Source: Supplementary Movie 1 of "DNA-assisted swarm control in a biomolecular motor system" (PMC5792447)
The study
The authors attach single-stranded DNA to microtubules, let kinesin fixed to a glass surface propel them using ATP, and test whether DNA strands added to the solution change how the microtubules behave towards each other. There are no cells: tubulin is from pig brain and the kinesin is recombinant human kinesin-1.

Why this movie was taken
It covers rigid microtubules (polymerised with GMPCPP, roughly 5 µm long) without added strands and with two kinds of added strand. Red microtubules carry a TAMRA-labelled receptor DNA (T16); green ones carry a FAM-labelled receptor DNA ((TTG)5). Yellow is where red and green overlap in the merged image. l-DNA1 is designed to be partially complementary to both receptor strands; d-DNA is designed to pair with l-DNA1 by strand exchange. Epifluorescence, 60× objective, about 25 °C. The movie opens with a text card. Playback is 100 times faster than real time; the frame interval is not stated. Scale bar 20 µm.

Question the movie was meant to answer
How do the red and green microtubules move, and how are they arranged relative to each other, in each DNA condition?

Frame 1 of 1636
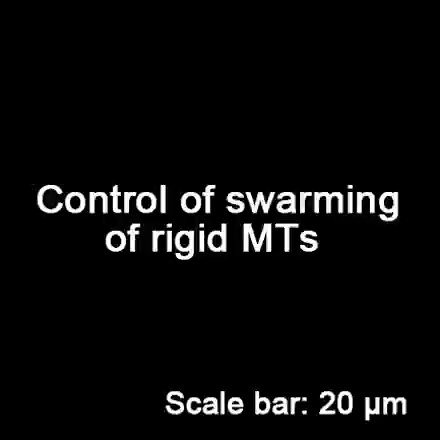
Surface-bound kinesin-1 drives this reconstituted system: each motor is fixed to the glass and uses ATP hydrolysis to step toward a microtubule's plus end, so the filament itself is pushed along with its minus end leading. No cell steers the filaments. In gliding assays generally, each keeps roughly its own heading, and filaments that meet usually cross or deflect without staying together. GMPCPP, a slowly hydrolysed GTP analogue, stabilises these filaments and is known to make them stiff, so they should glide along fairly straight paths.

The DNA adds a programmable attraction. One population carries TAMRA-labelled T16 and the other FAM-labelled (TTG)5, strands that should not pair with each other. l-DNA1 can pair partly with both and so bridge neighbouring filaments. Motor-driven collisions would supply the encounters, and many weak duplexes along the sides could hold the filaments parallel as they move. d-DNA should capture l-DNA1 by strand exchange, removing the bridges and freeing the filaments while the kinesin keeps working. The experiment therefore probes whether DNA can switch association on and off without stopping transport.

The state of the system is not yet known: this frame is only a title card announcing control of swarming in rigid microtubules, with no filaments, motion or association to judge.

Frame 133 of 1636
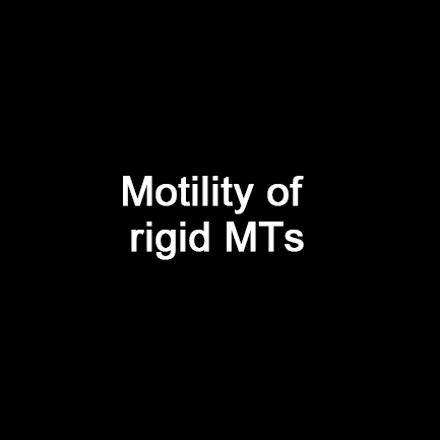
The microtubules are still out of view, so this interval says nothing yet about kinesin-driven movement or DNA-mediated association: one title card has given way to another, announcing the motility of rigid microtubules.

The new card names neither l-DNA1 nor d-DNA, so the coming section is probably the baseline without added strands. That baseline matters because filaments can also align for reasons unrelated to DNA bridging, such as crowding or steric deflection when they collide. If the receptor strands alone do not hold filaments together, TAMRA-labelled and FAM-labelled microtubules should glide singly in many directions, with only brief overlap as they cross. Lasting parallel groups at this stage would instead point to attraction that does not need l-DNA1. Sustained gliding would also show that the attached DNA leaves enough of the microtubule surface free for kinesin to bind and step.

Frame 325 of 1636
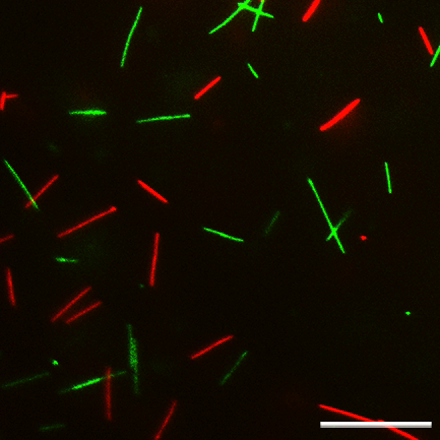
The TAMRA-T16 and FAM-(TTG)5 microtubules now lie dispersed on the kinesin surface, mostly as single filaments pointing in many directions. This fits the expectation that the two receptor strands do not pair with each other, in what is probably the baseline without l-DNA1. Where the two kinds meet, they cross at steep angles and overlap only at a point, rather than lying side by side as DNA-bridged partners should. Two TAMRA filaments lie nearly parallel but apart, which chance can explain at this density. A few thicker, brighter TAMRA rods could be same-type bundles or simply more heavily labelled filaments.

Nearly all the filaments are straight over roughly 5–10 µm, as expected of stiff GMPCPP lattices. Some FAM filaments have a bright middle and dim, soft ends, probably because a second filament overlaps them or part of the material sits off the kinesin surface. With no earlier view of these filaments, gliding itself is not yet demonstrated, nor whether the crossings are brief.

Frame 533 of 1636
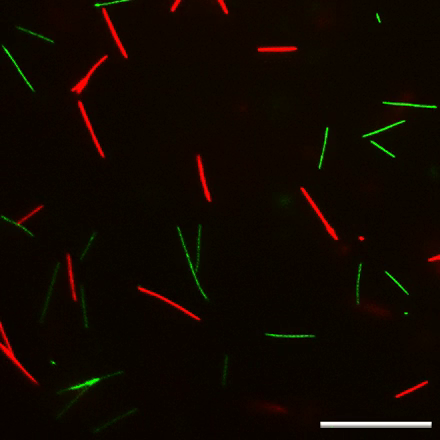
Kinesin is now demonstrably propelling the filaments: TAMRA-T16 and FAM-(TTG)5 microtubules advance along their own axes on independent headings, about 1.9 µm between successive images, so the attached DNA leaves enough lattice free for motors to step. Collisions do not bind the two kinds together. A long FAM filament and a thick TAMRA rod slide past each other nearly lengthwise in opposite directions, keep only a tip contact and then part. A TAMRA filament buckles where another FAM filament runs across it, then straightens and leaves. A third mixed pair overlaps at a shallow angle and also slides apart, leaving almost no overlaps now. This supports the baseline reading that the receptor strands alone do not hold unlike filaments.

A forked TAMRA pair is an exception, travelling joined while another TAMRA filament crosses it and leaves. Same-type sticking or a pre-existing bundle could explain it. Most filaments stay straight, though one FAM filament curved markedly, probably as motors pushed from behind while its front turned or was held.

Two bright FAM patches rounded up and drifted out of focus early on, probably filaments only loosely held by the motors. Another bright-centred FAM structure never moved and is probably stuck, overlapping filaments.

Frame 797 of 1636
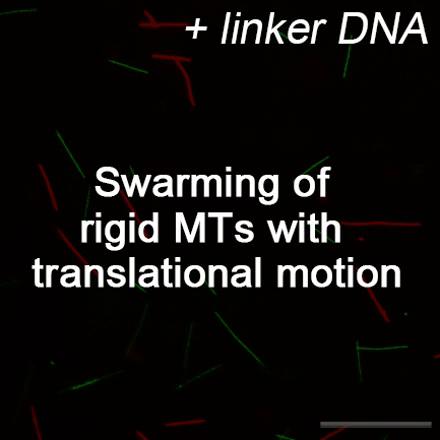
Kinesin keeps driving the microtubules as independent gliders to the end of what is evidently the no-linker baseline. Two FAM-(TTG)5 filaments meet at nearly a right angle, and one crosses past the other while both hold their headings. A TAMRA-T16 filament briefly touches a FAM filament at its tip, then travels on straight and free. Such contacts show that the receptor strands alone are too weak to align or hold most partners. One TAMRA filament bends sharply at its leading end where it meets another TAMRA filament. Steric deflection during continued pushing could explain this, as could same-type sticking, and the outcome is not shown.

The filaments then stop because the movie is paused behind the linker card. The same stuck FAM structure lies beneath it, so this is still the baseline field and not a response to l-DNA1. Bridging should next produce lasting mixed parallel groups. If their lattices stay stiff, these should translate along fairly straight paths, as the card announces.

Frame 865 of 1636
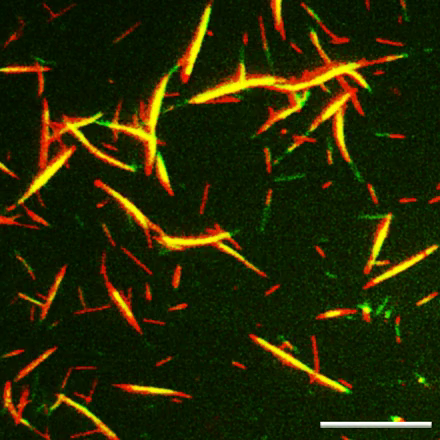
With l-DNA1 present, TAMRA-T16 and FAM-(TTG)5 microtubules travel together as mixed swarms, the lasting association the baseline lacked. Both labels overlap along most of each swarm and stay overlapped as it glides, as expected if many linker bridges resist separation while kinesin keeps pushing. The swarms are already formed in the first view of this new field, so their assembly is unseen, and a denser population may add to it by making collisions more frequent.

One swarm enters from the edge and extends over 30 µm, far longer than one filament, so its members must be staggered end to end. Another glides intact while its heading gradually turns. It then apparently meets a second swarm tip to tip, and several others now touch in branched chains; whether these fuse is not yet clear. Most swarms stay fairly straight and translate, consistent with stiff GMPCPP lattices, although long ones bend and one kinked sharply. Many short TAMRA filaments remain single, so recruitment is incomplete.

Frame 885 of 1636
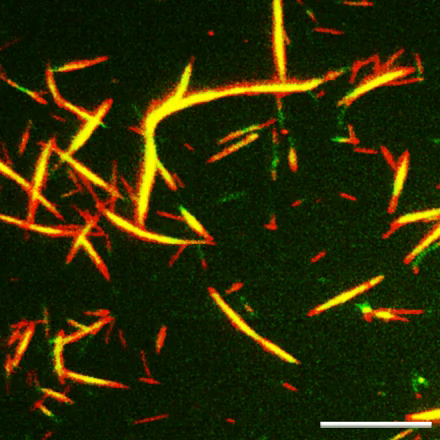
Collisions are now making the swarms larger, which settles part of the question I left open about tip-to-tip contacts. The long swarm, gliding front first, reached the rear of one already heading away nearly at right angles, then turned sharply to follow it. A third swarm merged at the bend, leaving one branched stream roughly 50 µm long. Probably l-DNA1 bridges form progressively along the overlap while kinesin keeps pushing, pulling the newcomer's front into line with its partner's travel.

Joining is not inevitable. One curved swarm crosses a thick one steeply and both keep their headings, while two swarms travelling in tandem stay separate. A mixed, FAM-tailed swarm that ran into the stream's flank now emerges from the other side on a steeper heading, so it probably passed through and was deflected rather than being a member that left.

Gliding swarms often show TAMRA-rich fronts and FAM-rich rears, but capturing the labels one after the other could create this offset.

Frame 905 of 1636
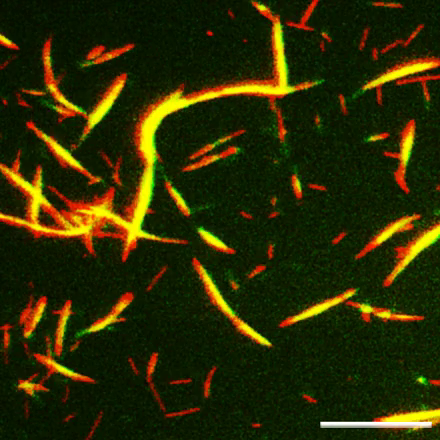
Kinesin keeps pushing the swarms along their own axes, and the outcome of a contact depends on its geometry. In the large branched stream, the third swarm's projecting rear has nearly vanished into the bend as its members follow the stream. This is probably because they meet at a shallow angle, where a long overlap lets many l-DNA1 bridges form. The FAM-tailed swarm that emerged from the stream's flank now glides clear on its own, so contact with a large swarm can turn a smaller one without capturing it.

Steep or tip contacts hold less well. The stream's front crosses another mixed swarm, which continues in its own direction, and a three-swarm chain has come apart into intact swarms on different headings. A swarm meeting the stream's rear almost at right angles has no thick continuation beyond it, so much of its front may be turning in.

Isolated swarms advanced roughly 5–6 µm while keeping their shapes, consistent with cohesive bundles of stiff filaments.

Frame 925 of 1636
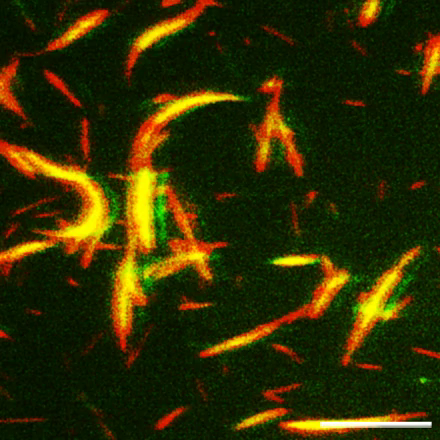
Kinesin now carries the large stream along its own bent path: its front and rear ends both advance roughly 15 µm while the bend stays nearly in place, so members follow the track of those ahead. The stream resolves into thick, staggered sections joined by thinner stretches, probably neighbouring swarms linked over limited overlaps by l-DNA1 rather than one uniform bundle.

Beside it, a swarm gliding in from the edge curls back and merges with another that has crossed the stream in nearly the opposite direction. Together they form a mixed hairpin roughly 10 µm across. Following a bound partner probably redirects the front while motors push from behind, so even stiff GMPCPP filaments can reverse course.

The swarm at the stream's rear corrects my guess that its front was turning in: it continued past, then forked into two branches as the stream moved away. Collisions can therefore split swarms as well as enlarge them.

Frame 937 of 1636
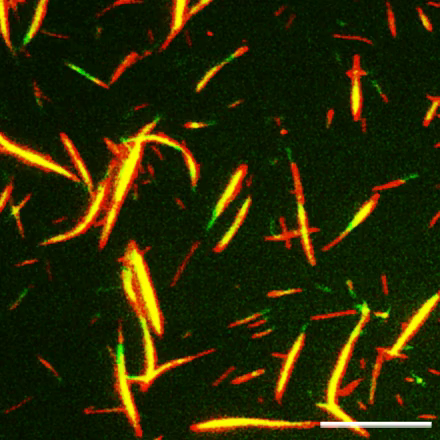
Kinesin advances swarms of very different size by about the same distance, roughly 15 µm, in one step. That is nearly three times the usual 5–6 µm between images, so images are probably missing here rather than the motors speeding up. Bundling does not noticeably slow transport, as also measured in related work (about 0.52 µm/s for swarms and 0.54 µm/s for single filaments; PMC6079095), probably because each added filament engages its own motors.

The large stream has come apart at its bend. Its thick section moved on ahead, while the curved section behind straightened and now heads off at a clear angle beside it. This limits my earlier reading that members follow the track ahead. The thin junctions probably carried too few l-DNA1 bridges to keep redirecting stiff GMPCPP bundles, whose elasticity favours straightening. The forked branches have also separated completely, apparently each as a mixed swarm, so cohesion persists within well-overlapped bundles even as weaker joints fail.

New contacts form meanwhile: a long swarm reaches the departing front of the stream and makes a branched junction. Another swarm now bends sharply near its front, though it may only be touching a second swarm tip to tip. The mixed hairpin is no longer intact; one limb probably continued toward the left edge, but the gap prevents tracing all its members.

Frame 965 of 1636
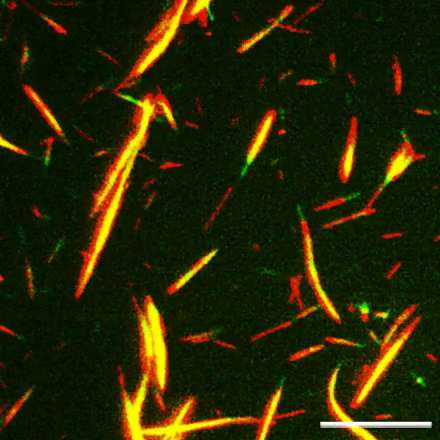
Kinesin keeps every swarm moving while l-DNA1 gathers them into larger, more branched assemblies, and those assemblies can contain opposed traffic. The thick swarm's front advances about 10 µm, while the neighbouring curved swarm's free end withdraws nearly as far the other way, apparently gliding antiparallel alongside it. The two now share a forked structure over 35 µm long. DNA pairing probably has no preference for filament polarity, but opposed motors would shear bridges between antiparallel filaments, so this overlap may not last.

Recruitment continues at the same junction. A FAM-tailed swarm runs front first into it with its rear still projecting, and the exposed arc has shortened as its end draws inward. Elsewhere, a horizontal swarm reaches a vertical one and builds a branched network, and two swarms converge into a broad, compact cluster.

Isolated swarms also advance roughly 10 µm with little change in shape, the same distance as the large swarm's front, so neither size nor branching has arrested transport.

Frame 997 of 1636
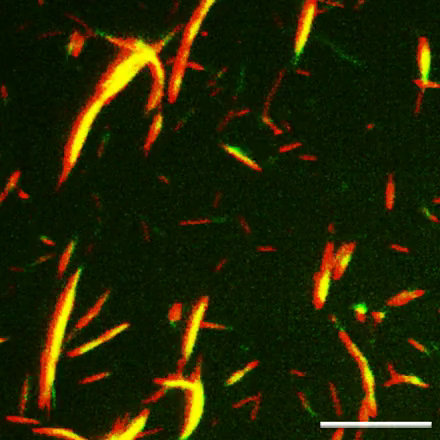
Opposing kinesin forces break the antiparallel overlap I thought unlikely to last: the two swarms slide apart, one advancing downward while the other climbs away, and each remains mixed. The parting swarms stay cohesive, so l-DNA1 bridges seem to hold co-travelling filaments better than opposed ones. Related work likewise saw filaments meeting from opposite directions pass without swarming (PMC6079095).

The climbing swarm then runs side-on into the large descending stream. Its rear draws into the junction and bends into a hook, so its front is probably turning back to travel with the stream, whose junction thickens. A curved swarm near the scale bar similarly bends to follow the rear of one it has caught.

Partner size does not guarantee capture. A small TAMRA-rich swarm crosses the released descending swarm and emerges intact on its original heading, while the larger one runs on straight. The broad cluster I described was only transient: a FAM-tailed swarm leaves upward as a TAMRA-rich one goes the other way.

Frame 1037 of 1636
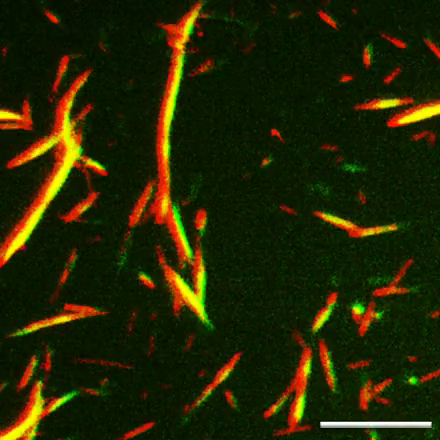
The climbing swarm's hook opens into an arc and lines up with the large descending stream, which supports my guess that it was turning back. The arc's free rear then shortens toward the junction, so l-DNA1 bridges probably guide its members along the stream while kinesin pushes from behind. Capture remains partial: a straight mixed branch emerges on the stream's far side, aligned with a strand entering opposite, so it probably crossed rather than bent. Another small branch leaves on the other flank, and the junction frays.

A descending swarm, now over 35 µm long, advances about 21 µm, bending only gently. Its front meets mixed swarms climbing almost head-on, creating a new antiparallel contact; the climbing group has splayed into several branches, perhaps because opposed motors pull it apart. In the lower-left, a long swarm curves into a sideways-running one and follows it. Two smaller swarms have just met tip to tip; whether they bind is not yet clear.

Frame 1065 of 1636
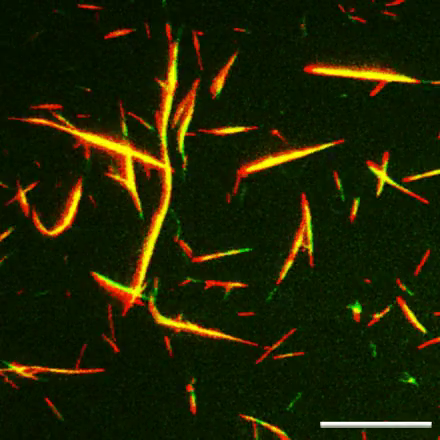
Kinesin pulls opposed swarms apart while those meeting head-on at shallow angles, but on similar headings, join. A mixed swarm climbing against the long descending one slides free of it, then runs steeply into the flank of a thick swarm entering from the left. This again suggests that l-DNA1 bridges cannot hold antiparallel overlaps against continuous shear. By contrast, two climbing swarms converge at roughly 30° and unite at their fronts into an inverted V, probably zipping together as their overlap grows.

Below the long swarm's front, a short descending section bends sharply to follow a rightward-moving partner. The thick swarm now touches the long one's side; its fate is unclear.

A mixed swarm has curled into a U about 9 µm across with no visible partner along its bend. Bridges formed while it was bent might lock in curvature despite stiff lattices.

Swarms jump about 17 µm midway, probably a time skip, so some identities, including the tip-to-tip pair's, are uncertain.

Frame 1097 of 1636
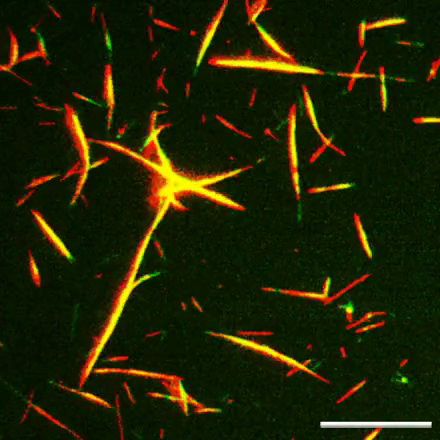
Kinesin drives three large swarms through one crossing, forming a swollen, star-shaped junction without stopping them. The thick swarm does not turn along the long one's flank but crosses it and meets an oncoming mixed swarm on the far side. Their free ends and the long swarm's front still advance roughly 14–17 µm, so any l-DNA1 bridges formed here do not arrest transport. The diffuse TAMRA-rich bulge is probably filaments deflected or stacked at the crossing; the long swarm's rear now enters it at a tilt.

Below, a small swarm bends onto the long swarm's flank, so steep approaches can also lead to capture. The inverted V has become one nearly straight swarm, supporting progressive zipping.

The U-shaped swarm opens into a gentle arc as it climbs, which argues against my guess that bridges locked in its curvature; stiff GMPCPP lattices probably straightened it. TAMRA and FAM briefly appear side by side across the field, but this is channel misalignment, not unbinding.

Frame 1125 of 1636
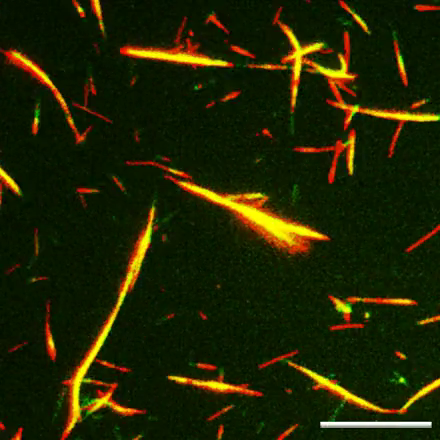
Two of the three swarms leave the crossing as kinesin carries them apart. The descending swarm's rear slips free, while the thick swarm advances about 16 µm on nearly its original heading. Large overlaps therefore do not guarantee capture: at steep crossings, motor pushing seems to break l-DNA1 bridges faster than they accumulate. The oncoming mixed swarm instead draws into the junction and does not reappear beyond it as a gliding swarm. A short mixed prong above the junction also turns to run with the thick swarm.

The diffuse bulge corrects my idea of filaments stacked at the crossing: staying on the thick swarm's lower flank, it swings from pointing backward to pointing forward, then lies along the swarm's front. It is probably a bundle, perhaps part of the vanished oncoming swarm, tethered by DNA but lifted off the kinesin surface, which would explain its blur and free pivoting. Its TAMRA and FAM signals split while neighbouring swarms stay overlapped, so it probably moved between sequential exposures.

A short swarm gliding leftward has reached the thick swarm's flank; capture is unclear. The descending front now bends more steeply downward among small swarms. Climbing swarms form a new branched cluster just behind the thick leftward-moving swarm, which leaves unaffected, and two lower-right swarms meet tip to tip in a V.

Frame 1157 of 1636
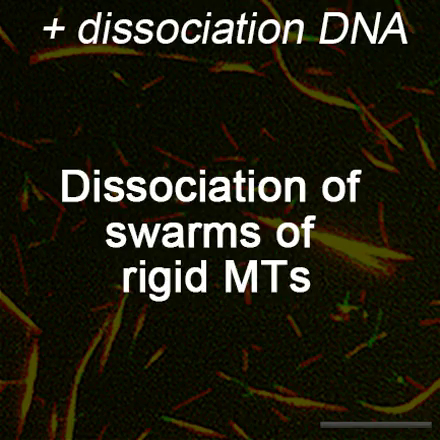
Swarms bridged by l-DNA1 are still bound and moving at the end of this section: kinesin carries the thick and descending swarms about 15 µm further. The lower-right V becomes a smooth arc as the left-hand swarm follows its partner, so tip contact can lead to capture. The branched cluster similarly sorts itself by heading: the leftward swarm turns upward to follow a climbing one, while another branch trails the departing leftward swarm.

The short swarm at the thick swarm's flank does not cross intact. A single TAMRA filament emerges on the far side and glides away, while the FAM-bearing part sinks into the thick swarm and is no longer seen outside it, so it was probably split and partly captured. The blurred bundle stays attached to the thick swarm's front, consistent with tethering. The descending swarm's rear splays, however, showing that cohesion is incomplete even without d-DNA.

The dissociation card overlies this same field, with its immobile FAM-rich clump, so d-DNA's effect is not yet visible. If strand exchange removes the linkers, swarms should fray into single filaments that keep gliding.

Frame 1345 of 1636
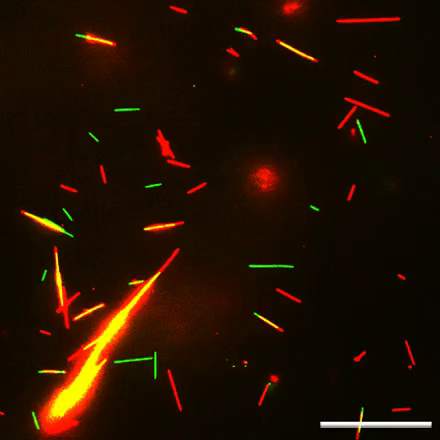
The system is now in the d-DNA section, where mixed swarms coexist with many free filaments. This is a new field of view, so the swarms here cannot be traced back to those seen before. One very large swarm, about 40 µm long, is still cohesive, with TAMRA-T16 and FAM-(TTG)5 overlapping along most of it. Many l-DNA1 bridges therefore probably remain. Its broad, out-of-focus glow suggests that filaments are stacked above the kinesin surface.

Straight single filaments of both kinds lie around it on varied headings. Free FAM filaments are more conspicuous than in the l-DNA1 section, where most unbound filaments carried TAMRA. Strand exchange may already have released some, but they could also have never joined, or this preparation may be sparser. Short branches project from the swarm's flanks, and small mixed bundles persist nearby. The branches could be leaving or arriving, so only later positions can show whether this swarm is fraying and whether kinesin still propels it.

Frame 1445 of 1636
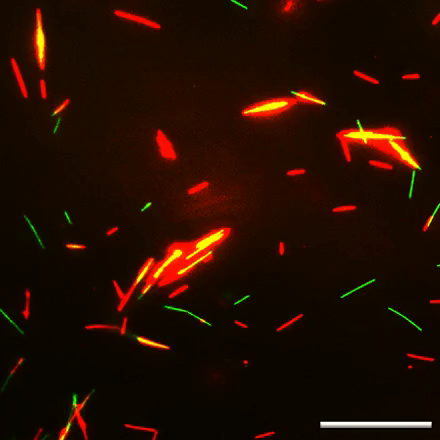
Kinesin is pulling the large swarm apart while its l-DNA1 bridges probably weaken under strand exchange with d-DNA. I called it one cohesive swarm, but it evidently held opposed members: its tapered end first retreats about 12 µm toward the lower left, then a mixed section emerges and drives about 23 µm the other way, leaving the rest behind. That section frays into staggered, nearly parallel rods, while the part left behind is reduced to thinner, crossing filaments, although some may have left the field. Free filaments of both labels keep gliding, roughly 4 µm between images, so loss of cohesion does not require loss of motor activity.

Opposed shear also split swarms without d-DNA, but fraying among members travelling together points more strongly to bridge loss. Dissociation is incomplete: two compact mixed bundles persist as they glide, and a new swarm enters from the right already splayed. TAMRA filaments look thicker here, probably from display scaling, so their apparent width does not indicate bundling.

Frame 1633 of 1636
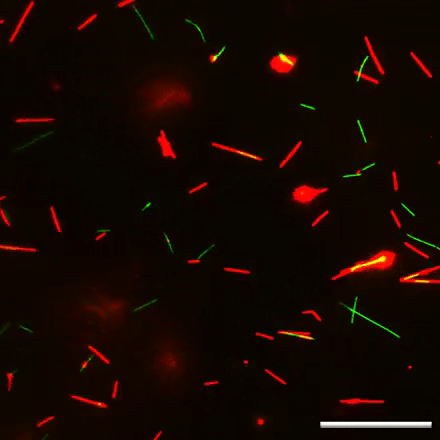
D-DNA has now turned most of the swarms back into single filaments or small pieces while many of them keep gliding, the switch the strand design predicts. The right-hand swarm breaks into forks and staggered rods, then mostly separate filaments, and by the end TAMRA-T16 and FAM-(TTG)5 microtubules lie mainly apart on many headings. The share of FAM signal lying on TAMRA falls from about three-quarters to one-third. Progressive exchange of l-DNA1 onto d-DNA probably leaves too few bridges to resist motor forces. FAM dims, but bleaching cannot explain filaments physically separating.

Release is incomplete. The staggered rods of the first swarm gather into a swollen, TAMRA-rich clump that descends, then turns up and rightward with filaments still attached. The right-hand swarm leaves a second clump, which glides on after its FAM filaments come away. Blurred patches are probably material off the kinesin surface, and such entangled material may be poorly accessible to d-DNA.

Not every free filament glides. The FAM filament across the right-hand swarm stays put after the swarm leaves, and stationary filaments become more common in both labels, so some motor contacts or filaments are probably failing. The linker-only field was followed over slightly more images without losing its mixed swarms, which makes bleaching or shear alone unlikely. It was a different field, however, so departures and local density may still contribute.

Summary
Surface-bound kinesin-1 uses ATP to propel stiff GMPCPP microtubules, and DNA determines whether they stay together. Times are frame numbers, because the real frame interval is not stated. Without added strands (about 325–604), TAMRA-T16 and FAM-(TTG)5 filaments glided separately on varied headings, and even lengthwise mixed overlaps slid apart. With l-DNA1 (about 800–1155), mixed swarms, already formed when first seen, kept moving while they merged, branched, crossed and split. Probably l-DNA1 bridges build up along overlaps, while motor forces and filament stiffness pull against them. Long swarms therefore redirected one another at some contacts (885, 1037), came apart at weak joints (937), and met in a three-swarm crossing that two of them left intact (1097–1125). In the d-DNA section (seen from 1345, in a new field), mixed swarms frayed while many free filaments continued gliding. By 1633 most filaments were single, although some bundles and clumps remained and more filaments were stationary. This fits strand exchange removing bridges without stopping kinesin generally, but the molecular exchange itself was not visible.

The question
The movie answers this clearly for arrangement, but only partly for cause. Without added strands, the two kinds glide independently: FAM signal overlaps TAMRA by 6% or less, close to chance, apart from an occasional joined TAMRA pair. With l-DNA1, they align in elongated mixed swarms that mostly translate along straight or gently curved paths. About 90% of FAM signal lies on TAMRA throughout, although many TAMRA filaments stay single. With d-DNA, that share falls from about 80% to 30% as swarms fray (1345–1633); release is incomplete. Filaments advance about 1.9 µm per image at baseline, 5.5 µm with l-DNA1 and 4 µm with d-DNA. Without image intervals these are not comparable speeds, and several larger jumps (near 352, 463, 583, 937, 1057 and 1453) are probably missing images. Each condition appears in a different field, swarm assembly from singles is unseen, and density differs. The linker-only field was followed over slightly more images than the d-DNA one and kept its mixed swarms. Time, shear or bleaching alone therefore explain the dissociation poorly, though departures and field differences may contribute.

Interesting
1. Swarms gliding in opposite directions separate, whereas some on similar headings zip together (965–1097). Motor shear may sort filaments by polarity. Related work also saw filaments from opposite directions pass without swarming (PMC6079095). I am moderately confident, since polarity is inferred from motion. Polarity-marked microtubules, with overlap lifetimes measured at different ATP and l-DNA1 concentrations, would test this.

2. Single filaments and the largest swarms advance nearly the same distance per image with l-DNA1 (about 5.1–5.6 µm in every size class), matching published speeds of about 0.54 and 0.52 µm/s (PMC6079095). Added filaments may bring their own motor contacts, or a few surface filaments may carry the rest. I am confident of the similarity but unsure of the cause. Measuring speed against filament number at several kinesin densities, with surface-selective (TIRF) imaging, would help separate these.

3. Rounded, TAMRA-rich clumps and compact bundles persist with d-DNA (1633), and at least one clump keeps gliding after its FAM filaments come away. Entanglement, lifting off the surface or non-specific sticking could protect them. The rise in stationary filaments suggests some motors or filaments also fail late. My confidence in any one cause is low. Labelled l-DNA1, three-dimensional imaging, swapped dyes and a non-complementary control strand could show whether bridges remain.

